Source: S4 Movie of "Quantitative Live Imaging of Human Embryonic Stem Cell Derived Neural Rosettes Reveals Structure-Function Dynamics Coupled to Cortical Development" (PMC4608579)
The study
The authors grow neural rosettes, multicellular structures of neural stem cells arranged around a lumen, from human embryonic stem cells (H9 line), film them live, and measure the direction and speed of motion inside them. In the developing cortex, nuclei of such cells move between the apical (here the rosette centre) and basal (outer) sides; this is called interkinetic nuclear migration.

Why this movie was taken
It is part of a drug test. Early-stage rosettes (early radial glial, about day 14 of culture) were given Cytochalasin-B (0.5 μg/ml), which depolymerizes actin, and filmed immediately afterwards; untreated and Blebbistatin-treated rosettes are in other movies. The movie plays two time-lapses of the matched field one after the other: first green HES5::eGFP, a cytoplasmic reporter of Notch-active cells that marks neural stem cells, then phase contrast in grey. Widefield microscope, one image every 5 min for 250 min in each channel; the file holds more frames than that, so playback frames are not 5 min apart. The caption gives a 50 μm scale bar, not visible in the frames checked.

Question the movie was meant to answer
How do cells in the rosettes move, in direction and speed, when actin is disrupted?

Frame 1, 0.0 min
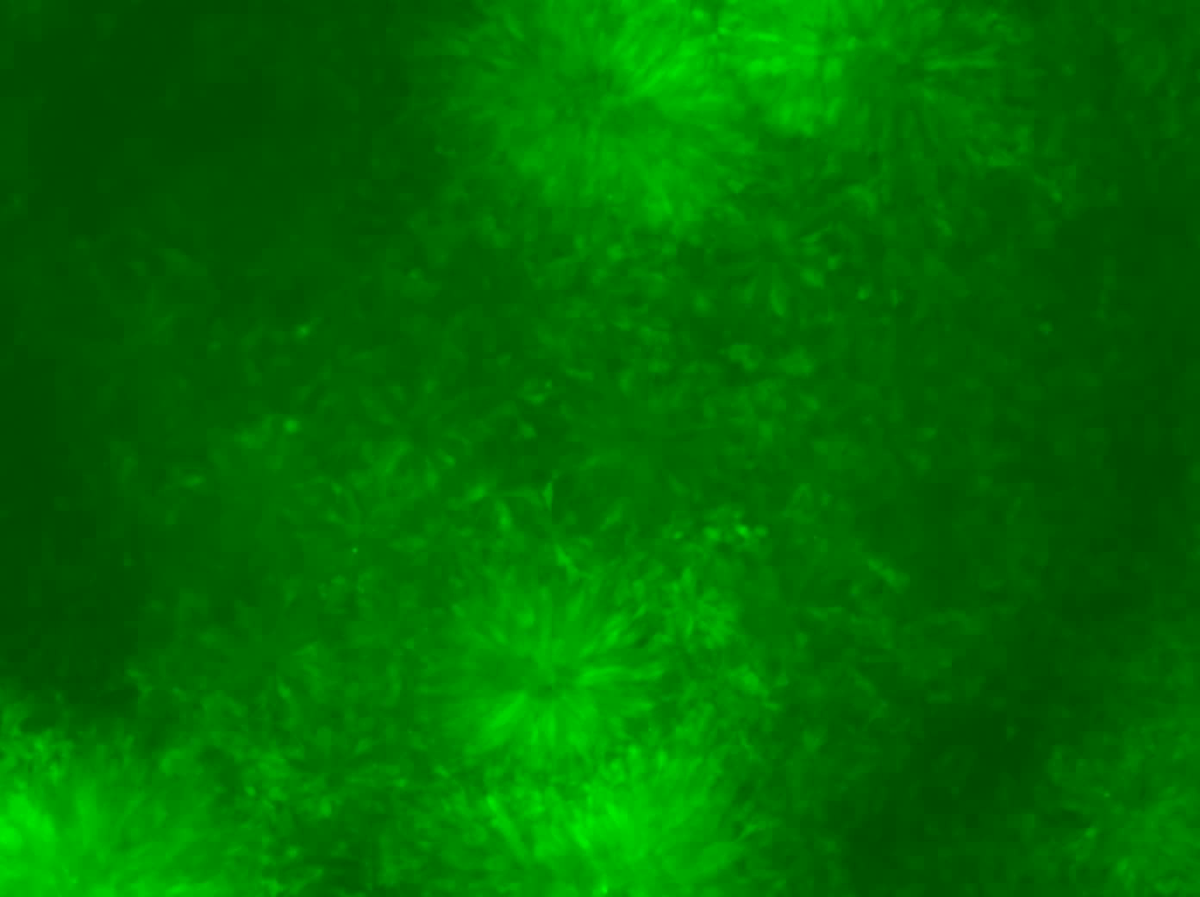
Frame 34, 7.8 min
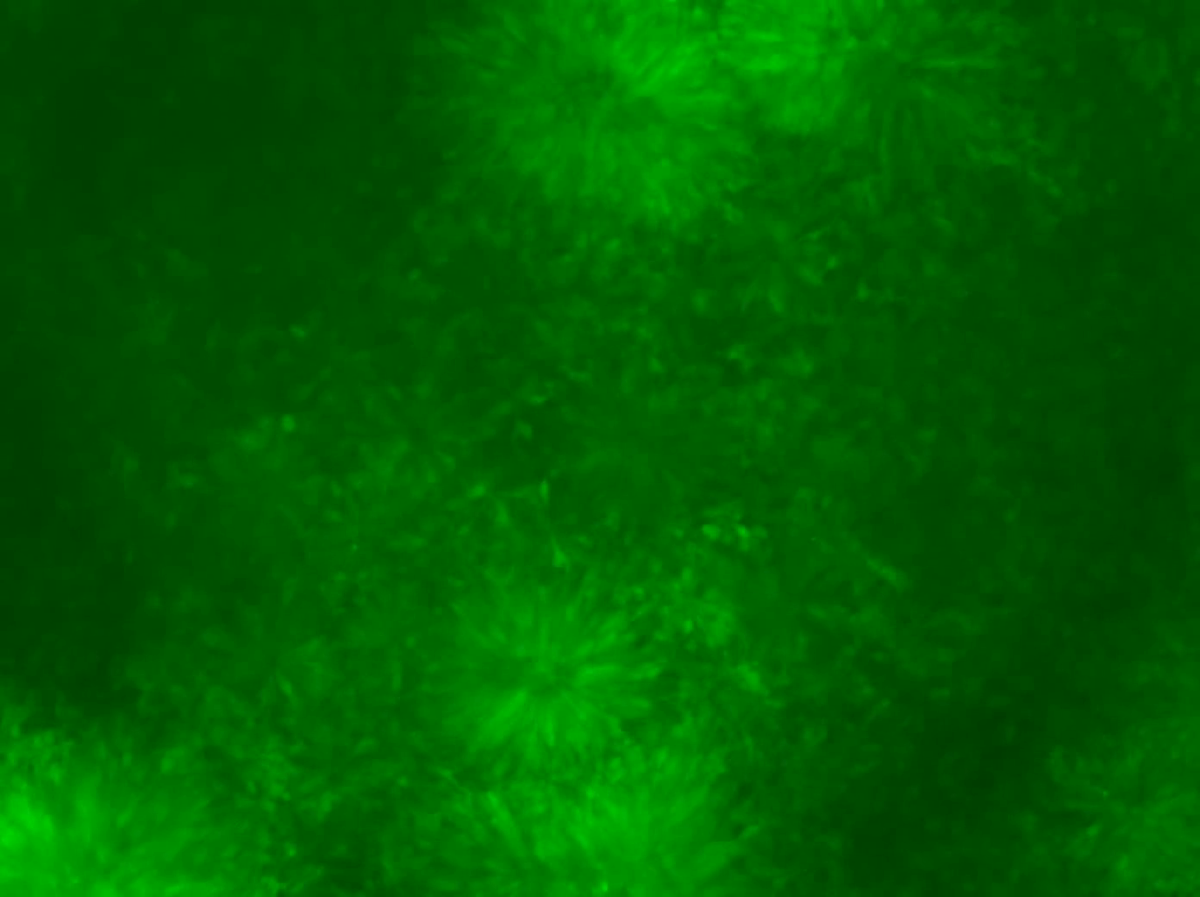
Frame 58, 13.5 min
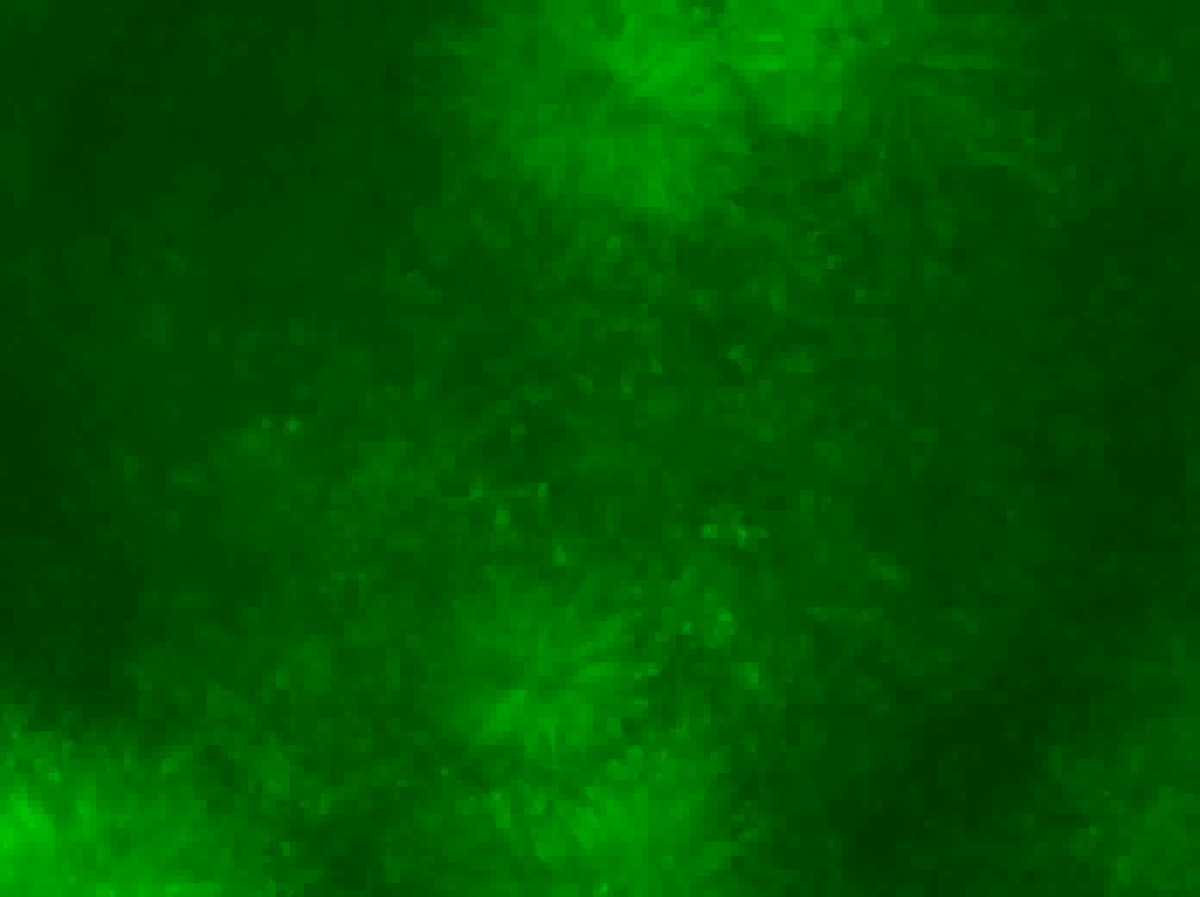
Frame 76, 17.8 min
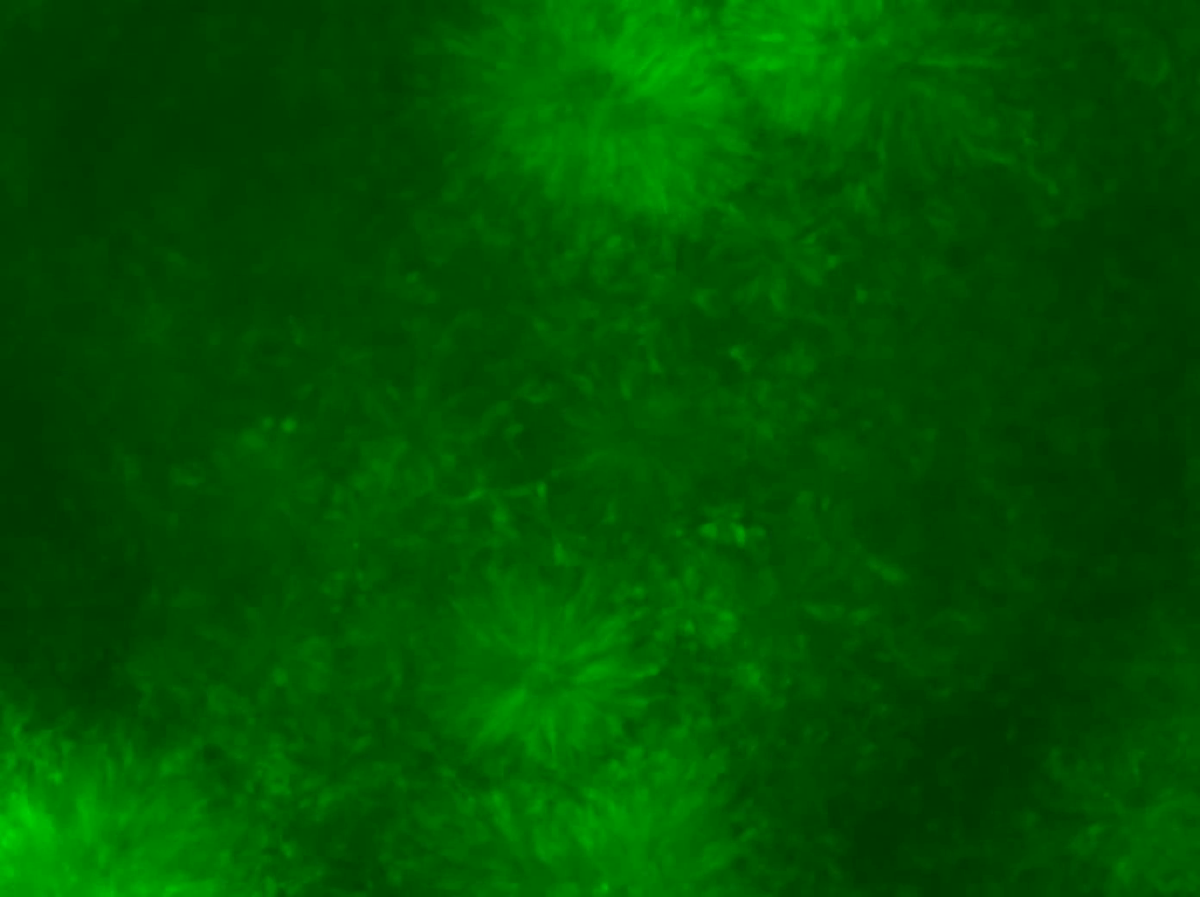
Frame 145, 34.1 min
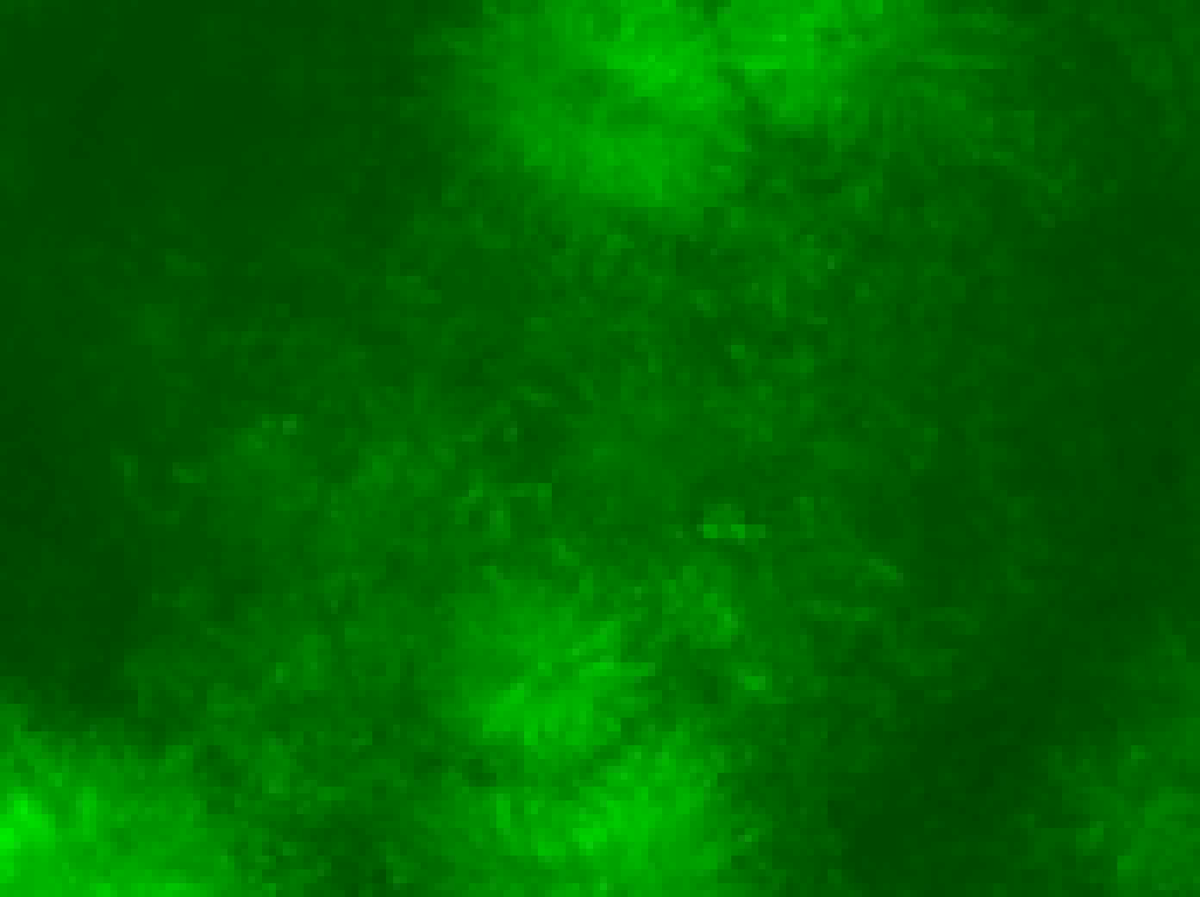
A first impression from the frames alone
Rosettes draw in early after Cytochalasin-B, then stop, instead of relaxing. Seen and measured in the notes: the outer cells move inward by about 5-7% of the rosette radius during the first ~100 real minutes and then stop, in both channels, while spokes keep one meeting point. Two other rosettes did the same; untreated and Blebbistatin movies measured alike did not. Established: Cytochalasin-B caps growing filament ends, so general relaxation would be a simple expectation. Inference: outer grip on the substrate or on bridging cells may fail before the apical actomyosin belt does, so residual apical tension pulls the rosette to a new balance. The size and the halt would then report stored tension. Thermal or medium-change shrinkage remains possible, with one movie per condition.

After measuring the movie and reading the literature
Actin drug makes neural rosettes briefly draw inward
In one film of human neural stem-cell rosettes given an actin-disrupting drug, 6 of 8 rosettes drew in by 3-9% in phase contrast during the first 100 minutes, but only 2 of those 6 then stopped; clear untreated rosettes in other films crept outward, and why this happens is untested.

There is one Cytochalasin-B movie, no described vehicle control and no z-stack, so cause cannot be settled here. What can be measured is motion.

In the close-up rosette, texture moves toward the centre by 5.1 px in phase and 3.7 px in GFP over the first 100 min (about 3-5% of the radius), then nearly stops. All sectors take part, the GFP edge retracts from 90 to 82 px, and a dark gap opens towards the adjoining bright rosette. Across the field, 6 of 8 rosettes move in by at least 3% in phase, but only 4 of 8 in GFP, and the adjoining bright rosette stays put. Only 2 of the 6 stop; the other 4 keep creeping in. So "draw in" holds for most, "then stop" for few, and the motion is not limited to the outer half.

The same measurement finds no such draw in clear rosettes of five other movies. S6 control rosettes move outward (3 of 3), as do S1 rosettes in phase (5 of 5). Five Blebbistatin rosettes stay within about 1.3% during the first 100 min, though one later reaches -2.7%. The field does not shrink as a whole, time constants differ, and rosettes do not jitter together. A smooth focal shift through dome-shaped rosettes remains possible, and one result favours it: the phase texture edge moves outward while features move inward.

In 3 of 3 rosettes tested the whole distribution of radial steps shifts inward early and returns later, as expected for tissue retraction. But a fast inward-biased tail remains after that shift is removed, as expected if outward nuclear movement is impaired; both may occur. I favour retraction at about 50%. A force balance is plausible: human rosette colonies spread, apparently with actin (PMC7593581), and the neural apical surface is contractile (PMC4309187). However, an Arp2/3 inhibitor did not change colony size in PMC7593581, and here the central quiet zone widens. Peripheral grip, apical tension and myosin are untested.

The paper already plots a related result: in Fig 7A the basal/apical ratio falls below one in 14 Cytochalasin rosettes, read as reduced INM. In this movie the inward bias is strongest early in 4 of 4 rosettes (fast out/in 0.38-0.62, later 0.84-1.15), though a second version leaves two rosettes near 0.8 late. Blebbistatin also lowers the published ratio. S1 and S2 Figs show no drug-treated time course. What is left as new is the early timing and net displacement in one film; whether it explains the published average is unknown.

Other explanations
1. Nuclear-migration imbalance (about 25%): basal-ward movement blocked, apical-ward movement continues until nuclei are packed. For: the paper's reading, and the fast inward tail left after median removal in 3 of 3 (0.64-0.75; control 0.98 and 0.88). Against: the bulk of patches shifts, the GFP edge retracts, a gap opens.
2. Slow focus or settling shift through dome-shaped rosettes (about 20%). For: exponential course from the first frame; fine phase detail drops most in the first acquisitions everywhere (perhaps compression); the phase texture edge moves out while features move in. Against: time constants 29-120 min, uncorrelated step residuals (-0.22 to 0.29, 4 rosettes), absent from the other movies, F still. The correlation test excludes shared jitter, not a smooth focal drift. Not excluded without a z-stack.
3. Vehicle, medium-change or osmotic effect (about 5%). Against: no whole-field strain; little in Blebbistatin. But the S6 control is captioned as without inhibitors and no vehicle is described in the passages read.
4. Bleaching or display scaling alone: rejected, because phase shows the drift more strongly than GFP.

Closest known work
Nearest: PMC4608579 (the source, opened): same experiment; reports the net inward bias (B/A <1, 14 Cytochalasin rosettes). Left as new: that in this one film the bias is concentrated in the first ~100 min and comes with a net displacement of 3-9% in 6 of 8 rosettes (phase).
Nearest outside it: PMC7593581 (opened, passages): human NPC colonies spread over 200 min, thought to depend on actin; Arp2/3 inhibitor CK-666 for 10 h reduces luminal area without significant colony-size change; ROCK inhibitor enlarges colonies. Same: human rosettes, spreading against contractility. Differs: no acute cytochalasin retraction in the passages read; the unchanged colony size with CK-666 does not support the idea that loss of actin assembly shrinks the tissue.
PMC4309187 (opened, passages): review; laser cuts show a contractile neural apical surface. No cytochalasin passage seen.
PMC2791877 (opened, passages): zebrafish retina; myosin II inhibition strongly reduces IKNM, which supports the INM rival. Cites a 1978 study of cytochalasin B in mouse neuroepithelium that I could not read.
PMC11285874 (search abstract only): flows in cell aggregates from traction against tissue tension.
From memory only, not tested: cytochalasins make other cells and epithelia retract.

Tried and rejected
Whole-field shrinkage (strain about zero). Shared focus jitter (no step synchrony). Simple shrinkage of the phase outline (edge moves out). A stop shared by all rosettes (only 2 of 6). GFP half-radius for C and D unusable because of neighbours and background. Weak S6 spot R: inward at -1.8% phase, GFP unstable (-9.7 vs -3.1 px at two lags); not used as a rosette but reported. Sharpness could not settle focus because of compression. Random-disc null used only R 100 px, so it is approximate for smaller rosettes. A check returned no printed output and was rerun as 17-18. Nine searches (27, 28, 30-33, 38, 39; and source reading) found no report of cytochalasin-induced rosette retraction; several were poorly targeted, so absence is weak evidence. No further test could be run within the call limit.

